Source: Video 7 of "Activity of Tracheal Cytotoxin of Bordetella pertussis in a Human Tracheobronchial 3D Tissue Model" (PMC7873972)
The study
The authors grow primary human tracheobronchial epithelial cells with fibroblasts on a porcine intestinal submucosa scaffold at an air-liquid interface, until beating cilia are seen. They then test what tracheal cytotoxin (TCT, a cell wall fragment) and lipopolysaccharide (LPS), alone or together, do to this tissue.

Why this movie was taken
It is the 24 h recording of a model given 100 ng/ml E. coli LPS alone on its apical side; companion movies show models before treatment and after medium only, TCT, or TCT with LPS. Single panel, grey-level high-speed video with no fluorescent marker described, of tissue submerged in medium at 37 °C. The methods give a 40× water immersion objective for cilia recordings, 640 × 480 pixels, 100 frames per second; this clip lasts 10 s. No scale bar or clock is visible in the frames shown. The main text and the captions number some of these movies differently; the caption is followed here.

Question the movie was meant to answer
After 24 h with LPS, where on the surface are cilia beating, and how do they move?

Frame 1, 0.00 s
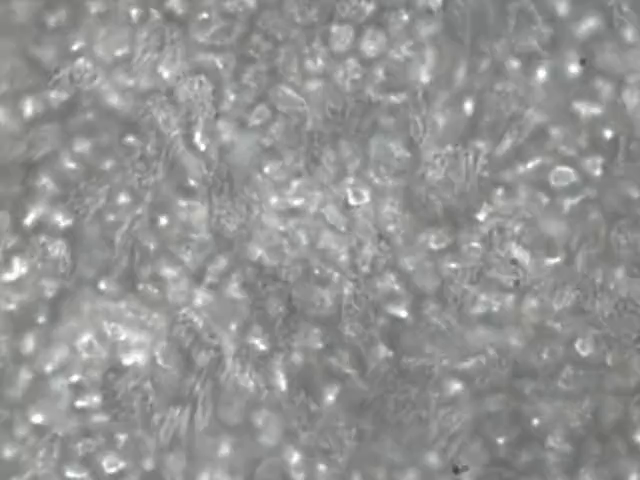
The tissue is a rebuilt human airway lining seen from its apical side. In this epithelium, multiciliated cells sit among mucus-secreting and basal cells, with fibroblasts in the scaffold below. Each multiciliated cell typically carries a few hundred motile cilia, whose dynein motors burn ATP to slide microtubule doublets and bend the shaft, usually around ten times a second at 37 °C; at 100 frames per second each beat is sampled several times. Together, such strokes move mucus along the airway.

The experiment asks whether 24 h of apical LPS disturbs this. LPS is classically sensed through TLR4, but mouse and human airway cells also answer it within seconds through the TRPV4 calcium channel, which in mouse cells speeds the beat (PMC5651912). In the proposed route for TCT, mucus-secreting cells sense it through NOD1 and nitric oxide builds up in ciliated neighbours, which stop beating and are extruded (PMC13461146). LPS alone therefore asks what endotoxin does without that signal.

After 24 h, the surface still appears to bear cilia: tufts of fine, roughly parallel strands, clear in the close-up, stand in separate patches and point in different directions. Smoother areas between them are probably non-ciliated cells or tissue out of focus. Bright round bodies may be rounded or shed cells, blebs or mucus; they cannot be blamed on LPS without the controls. One still frame cannot show whether the tufts beat.

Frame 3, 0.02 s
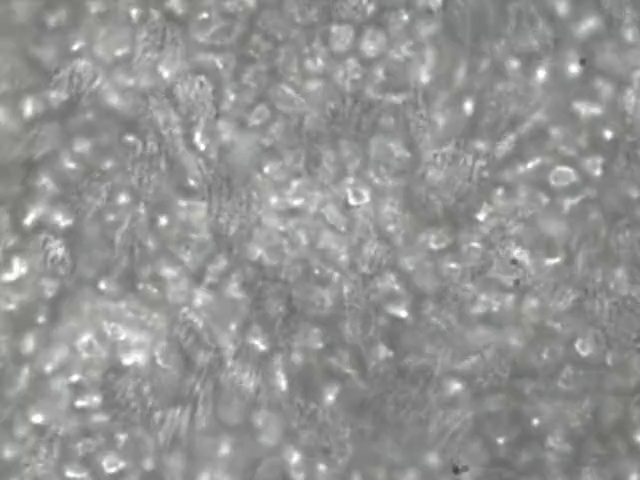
The multiciliated cells are most likely beating: within 20 ms, strands in many separate tufts have changed arrangement, while the ring-shaped body and bright spots beside them have stayed in place. Tissue drift would have carried everything together, so the motion belongs to the cilia. In the close-up, one tuft loses most of its row of parallel strands, as expected if the shafts bend or swing out of focus.

At a typical 10 beats per second, 20 ms is about a fifth of a cycle, enough for dynein-driven sliding to bend a shaft visibly. Two frames cannot give frequency, stroke direction or coordination, and some cilia may be pushed passively by their neighbours' flow.

Fine strands now show in some areas that looked smoother before, so not all of those are non-ciliated, as I had suggested. LPS alone has apparently not stopped ciliary motion, but whether it altered the beat needs the controls.

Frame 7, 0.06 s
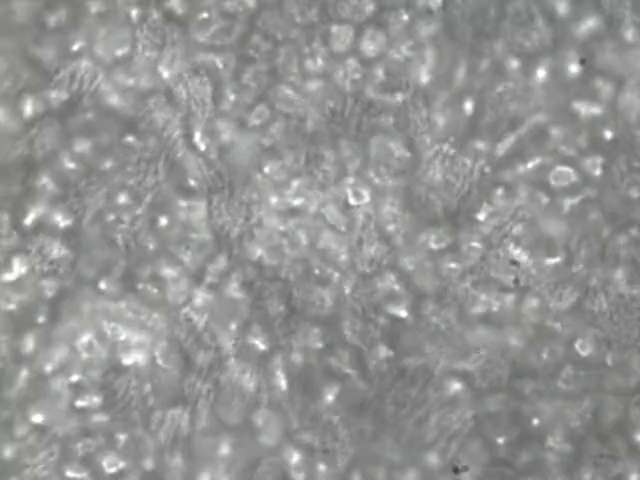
The multiciliated cells are carrying their strokes onward, and neighbouring cells are at different points of the cycle. Beside the two dark specks, a patch that was only speckled now shows slanted parallel strands, and the tuft near the ring-shaped body has gone from short, upright tips to longer, tilted shafts. Viewed from above, a cilium probably looks like a dot when it stands toward the objective and like a line when dynein sliding lays it over. Meanwhile other tufts, such as the streaked one on the opposite side of the field, have lost some of their lines, so the cells are not beating in unison. That fits local coupling through the fluid, but a travelling wave cannot be confirmed here.

The 40 ms covers perhaps 40% of a typical cycle, and no tuft has clearly returned to its starting shape, so frequency remains open. The two dark specks lie at the same place in recordings of other models, so they are dirt in the light path and say nothing about this tissue or its flow.

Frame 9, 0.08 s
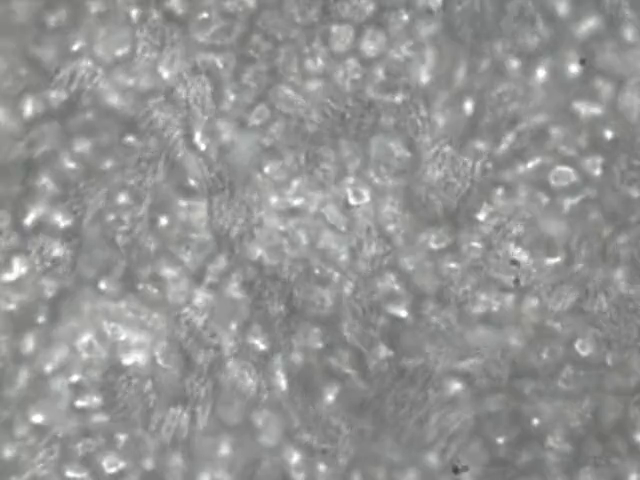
The cilia beside the two dark specks are leaving the laid-over part of their stroke. Their slanted parallel strands have mostly broken up by 0.08 s, leaving faint remnants among speckle, probably because the shafts are swinging upright or out of focus as the active dynein sets switch. The strands had come into view within about 20 ms and are fading over a similar time, so this patch does not yet show which swing is faster or which is the effective stroke. Nor is it proof of a completed beat, because a cilium can pass through a similar end-on view twice per cycle.

Other multiciliated cells are in different phases. The central upper tuft changes from upright stripes to speckle, while a lower tuft on the opposite side now shows clearer separate shafts. The ring-shaped body stays in place, so the cilia are moving, not the tissue. LPS-exposed cells therefore still have working motors in several patches, though normal beat frequency and clearance remain untested.

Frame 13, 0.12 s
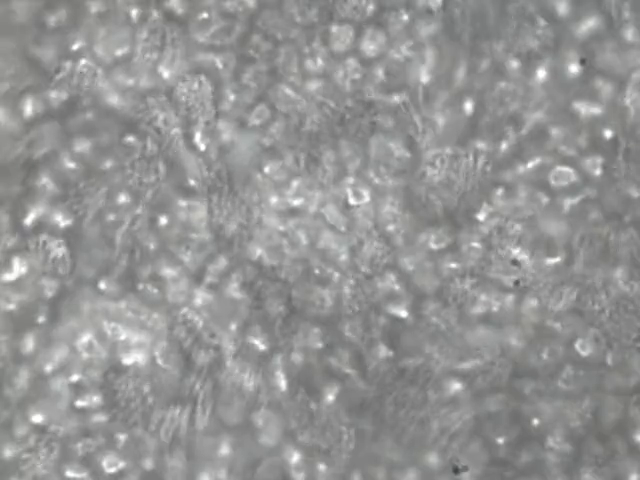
The multiciliated cells are still cycling, and the tuft beside the ring-shaped body has swung into a new phase. Its speckled patch, which tapered downward at 0.08 s, tightens by 0.10 s and is a row of short, upright parallel strands by 0.11 to 0.12 s. That pose matches the row of upright strands it showed at 0.00 s much better than any frame between, so this is probably its first return to an earlier pose. A cycle near 0.12 s would mean roughly 8 Hz, but one resemblance is not a measured period.

Neighbouring cells again differ. Next to that tuft, a few long shafts come into view as separate lines, and the shafts of the lower tuft on the opposite side lengthen. Meanwhile the cilia beside the two dark specks stay largely speckled, yet the speckle keeps changing, so they are probably still beating through end-on poses rather than resting. Their stroke direction remains unresolved from above.

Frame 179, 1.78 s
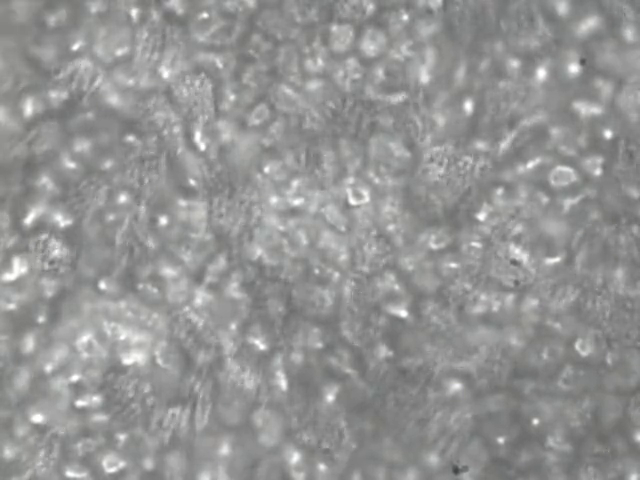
The multiciliated cells have kept beating for another 1.7 s, with the same patches active and no visible loss of cilia or shedding of cells. The ring-shaped body and bright bodies keep their places, so the epithelium stays anchored while its cilia cycle.

The clearest rhythm is in a slanted bundle of cilia between the ring-shaped body and its neighbouring tuft. The bundle is long at 1.66 s, almost gone at 1.70 s, and long again by 1.74 s. Those two long views lie at the end of one extended phase and the start of the next, so 80 ms is less than a full beat; over the whole interval the bundle cycles at 8.8 Hz, about 114 ms per beat. The neighbouring tuft shows upright strands around 1.74 to 1.75 s and speckle at 1.78 s, and it cycles more slowly, at 7.9 Hz. Cells this close therefore run at different rates.

Sustained beating implies that ATP supply and dynein regulation still work after LPS exposure. Whether these strokes transport mucus is unclear, because no free particle is seen travelling.

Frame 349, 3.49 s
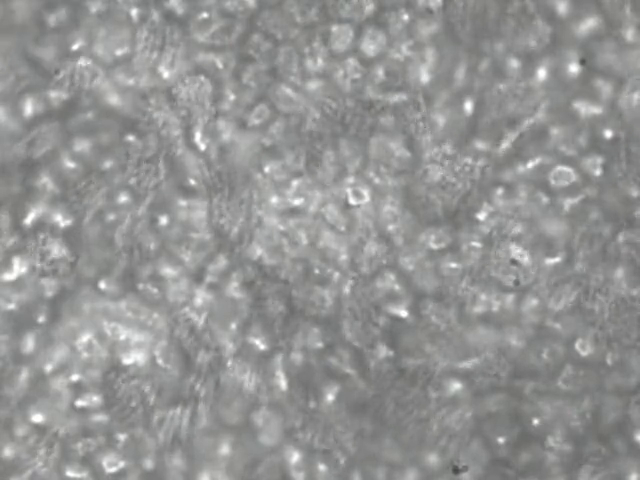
The multiciliated cells have kept the same state of activity for another 1.7 s, many more beats, with the same patches moving and no sign of slowing. The anchored bodies have not shifted, so nothing visible is being cleared or shed.

The slanted bundle near the ring-shaped body again gives the best clock. It is long at 3.37 s, reduced to a faint stub at its lower end at 3.40 s, and long again by 3.45 to 3.47 s. Its collapses are again about 0.11 s apart, and its rate over the interval is unchanged at 8.8 Hz, unless the bundle is a mucus strand driven by cilia at that rate.

Its neighbouring tuft now shows upright strands while the bundle is faint, whereas around 1.74 s both were visible together. The tuft still runs at 7.9 Hz, so in that time the bundle has gained about one and a half beats on it, enough to reverse their relation. Each cell probably keeps its own dynein-driven rhythm, with any fluid coupling too loose to lock them; this cannot be blamed on LPS.

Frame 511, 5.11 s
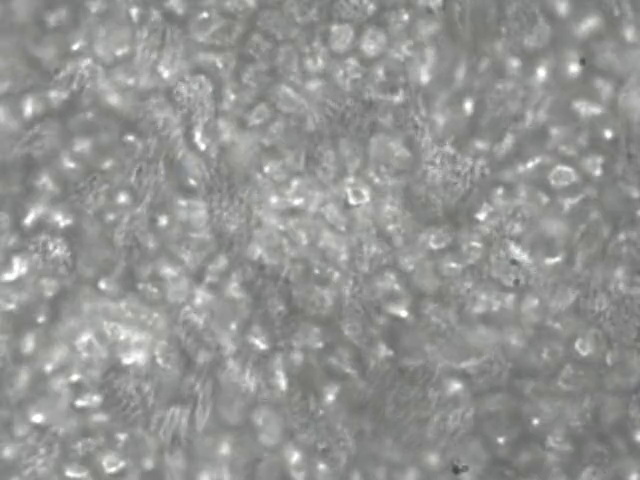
The multiciliated cells are holding a steady beat halfway through the recording. The same patches are active, and the ring-shaped body remains anchored, so this surface shows no rundown or shedding.

The slanted bundle gives a third timing: it is a short stub at 5.01 s, long from 5.03 to 5.07 s, thinner at 5.08 s and broken up again by 5.11 s. Successive collapses a little over 0.1 s apart fit its unchanged 8.8 Hz, within the usual range for airway cilia at 37 °C.

The neighbouring tuft, still near 8 Hz, shows upright strands at 5.03 to 5.05 s while the bundle is long, as around 1.74 s but unlike 3.40 s. Since 1.74 s the bundle has gained close to three whole beats on it, which brings the pair back to the same relation. Their relative phase therefore drifts steadily rather than staying locked, as expected of weakly coupled cells with different rates. Regular beating does not establish effective clearance, which also needs aligned strokes, and any effect of LPS still needs the controls.

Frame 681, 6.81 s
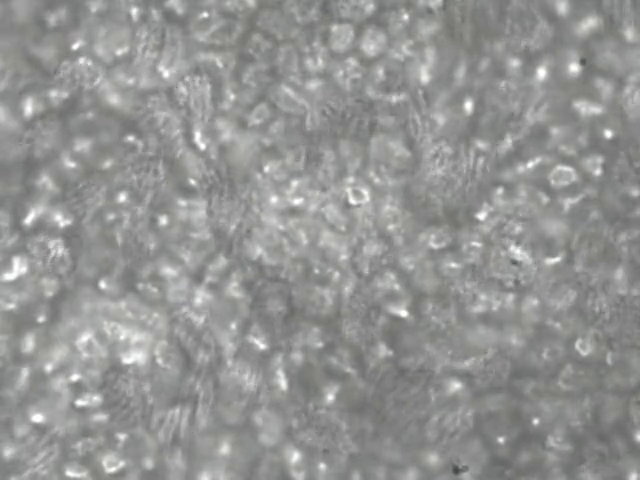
The multiciliated cells are still beating in the same patches after another 1.7 s, and the ring-shaped body remains anchored, so the tissue shows no rundown or loss of cells.

The tuft beside the slanted bundle now shows its own clock to the eye. Its upright strands show at 6.69 s, give way to speckle by about 6.72 s, and reappear on the side nearest the bundle at 6.81 s, about 120 ms later, which fits its steady 7.9 Hz. The bundle is faint at 6.69 s, long from 6.72 to 6.77 s and breaking up by 6.79 to 6.81 s, a shorter cycle that fits its 8.8 Hz.

The tuft's strands again appear while the bundle is faint, as at 3.40 s but opposite to 5.03 s, because the faster bundle has gained about another one and a half beats. Fluid coupling between these neighbours is thus too weak to lock their dynein-driven rhythms. An LPS effect on that coordination cannot be judged without the controls.

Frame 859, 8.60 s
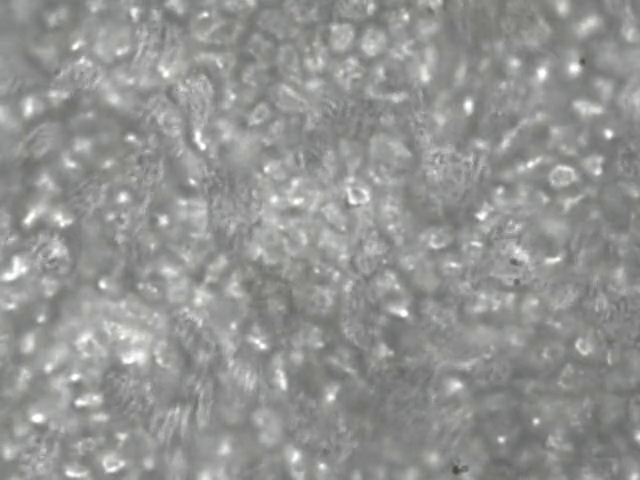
The multiciliated cells are still beating in the same patches near the end of the clip, with no visible rundown or shedding; the ring-shaped body remains anchored.

The slanted bundle passes through a similar pose twice: it is thin with its far end curved at 8.50 s, shrinks to a stub at 8.52 s, is long from 8.54 to 8.57 s, and is thin and curved again by 8.60 s. This beat took about 100 ms, slightly shorter than its average of 114 ms. The stub always persists at the same end, so the cilia are probably rooted there while their tips swing in and out of focus. Here the bundle regains its length within about 20 ms and loses it over about 40 ms, but over many beats the two changes take similar times, so the view from above does not reveal which swing is the effective stroke.

The neighbouring tuft shows only short strands at 8.54 to 8.57 s, so its phase relative to the bundle is hard to read in this beat; it still runs about one beat per second slower.

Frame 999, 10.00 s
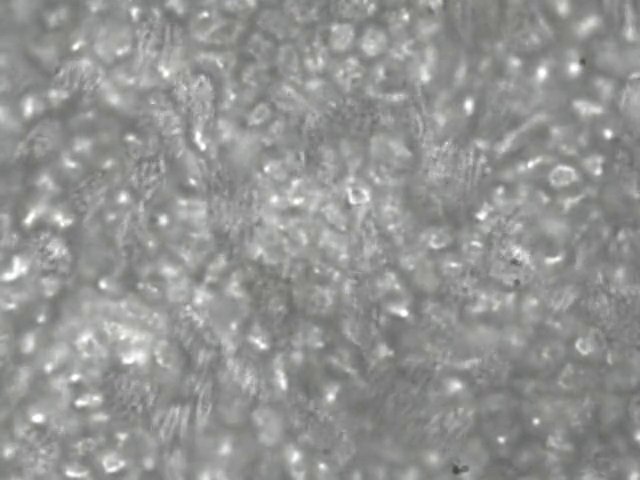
The multiciliated cells end the recording as they began it, beating in separate patches across the surface at an unchanged rate, with no rundown or shedding visible.

The tuft shows upright strands at 9.88 s, turns speckled from about 9.92 to 9.96 s, and regains clear strands by 10.00 s. That is about 120 ms per beat, close to its 7.9 Hz. The slanted bundle stays long to 9.92 s, thins and breaks up by 9.96 to 9.97 s, and is long again by 10.00 s. Both are extended together this time, unlike at 6.69 s, because the bundle's faster rhythm has kept drifting past the tuft's; neighbouring cells are at most loosely coupled.

After 24 h of LPS alone, then, many cells keep working dynein motors and enough ATP to beat. This is compatible with LPS needing TCT to do serious ciliary damage, but cannot show it: mild slowing, lost ciliated cells or poor mucus transport would need the companion recordings.

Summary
Multiciliated cells in this rebuilt airway lining beat throughout the recording, each swinging a tuft of cilia by ATP-fuelled dynein sliding. Within the first 0.02 s, strands changed pose in many separate tufts while the ring-shaped body stayed still, so the cilia moved and not the tissue. From 0.00 to 0.12 s, tufts alternated between speckle and parallel strands, probably as shafts passed from upright to laid over. Rhythmic beating covers roughly half to 60% of the field, in patches that mostly run between 7 and 9 Hz (median 8.4 Hz). Rate and strength are the same in the first, middle and last third. The kymograph, from the edge of the field, shows the same: one active band near 9.7 Hz and another near 8.1 Hz, with no slowing. The slanted bundle holds 8.8 Hz and its neighbouring tuft 7.9 Hz, so their relative phase drifts by almost one beat each second. The anchored bodies kept their places, with no shedding visible; the dark specks are dirt in the light path. Working motors and ATP supply therefore persisted after 24 h of LPS, but nothing is seen carried along, so useful transport is not shown.

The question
The movie answers this largely. Cilia beat in many separate patches across the surface, including beside the ring-shaped body, in the central upper area and on the opposite side. They swing back and forth at about 6 to 10 Hz, each patch keeping its own rate. About 40% of the field has no clear rhythm; it may lack cilia or lie out of focus. Stroke direction is unresolved.

Companion movies give context from one field each. Before LPS, beating covered about 90% of the field at a median of 10 Hz. The other model went from about 80% at 9 Hz to 64% at 14.5 Hz after 24 h in medium alone. Coverage after LPS is thus close to that after medium, so loss of ciliated cells to LPS is not shown. The beat is slower than after medium, but different models, fields and perhaps temperature could explain that. Fields after TCT, or TCT with LPS, had less rhythmic area, about 40%.

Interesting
Neighbouring cells keep separate clocks. The bundle and tuft appeared together near 5.03 s and 10.00 s but alternated at 6.69 s, as a steady 0.9 Hz difference predicts. In the zebrafish nose, similar frequency patches match individual cells and limit synchrony to local domains (PMC9940908). Confidence is high for the drift, moderate that fluid coupling is weak. Raising medium viscosity, which should strengthen coupling, would test it.

The beat after LPS is slower than after medium alone, 8.4 against 14.5 Hz. One idea is that LPS prevents a speeding caused by fresh medium; another is that the mock model was warmer or differed by chance. LPS itself can speed airway cilia within seconds (PMC5651912), the opposite direction. Confidence is low. Repeated fields in several models, with measured temperature, would decide it.

Tufts point in different directions, and no travelling body is found here, although drifting bodies are detected in the pre-LPS and medium-only movies. Planar polarity may be incompletely aligned, or there may simply be nothing loose to carry. Confidence is moderate for the varied orientation, low for its cause, because visible tilt also changes with beat phase. Bead tracking, with basal-foot staining for polarity, in LPS and control models would test it.

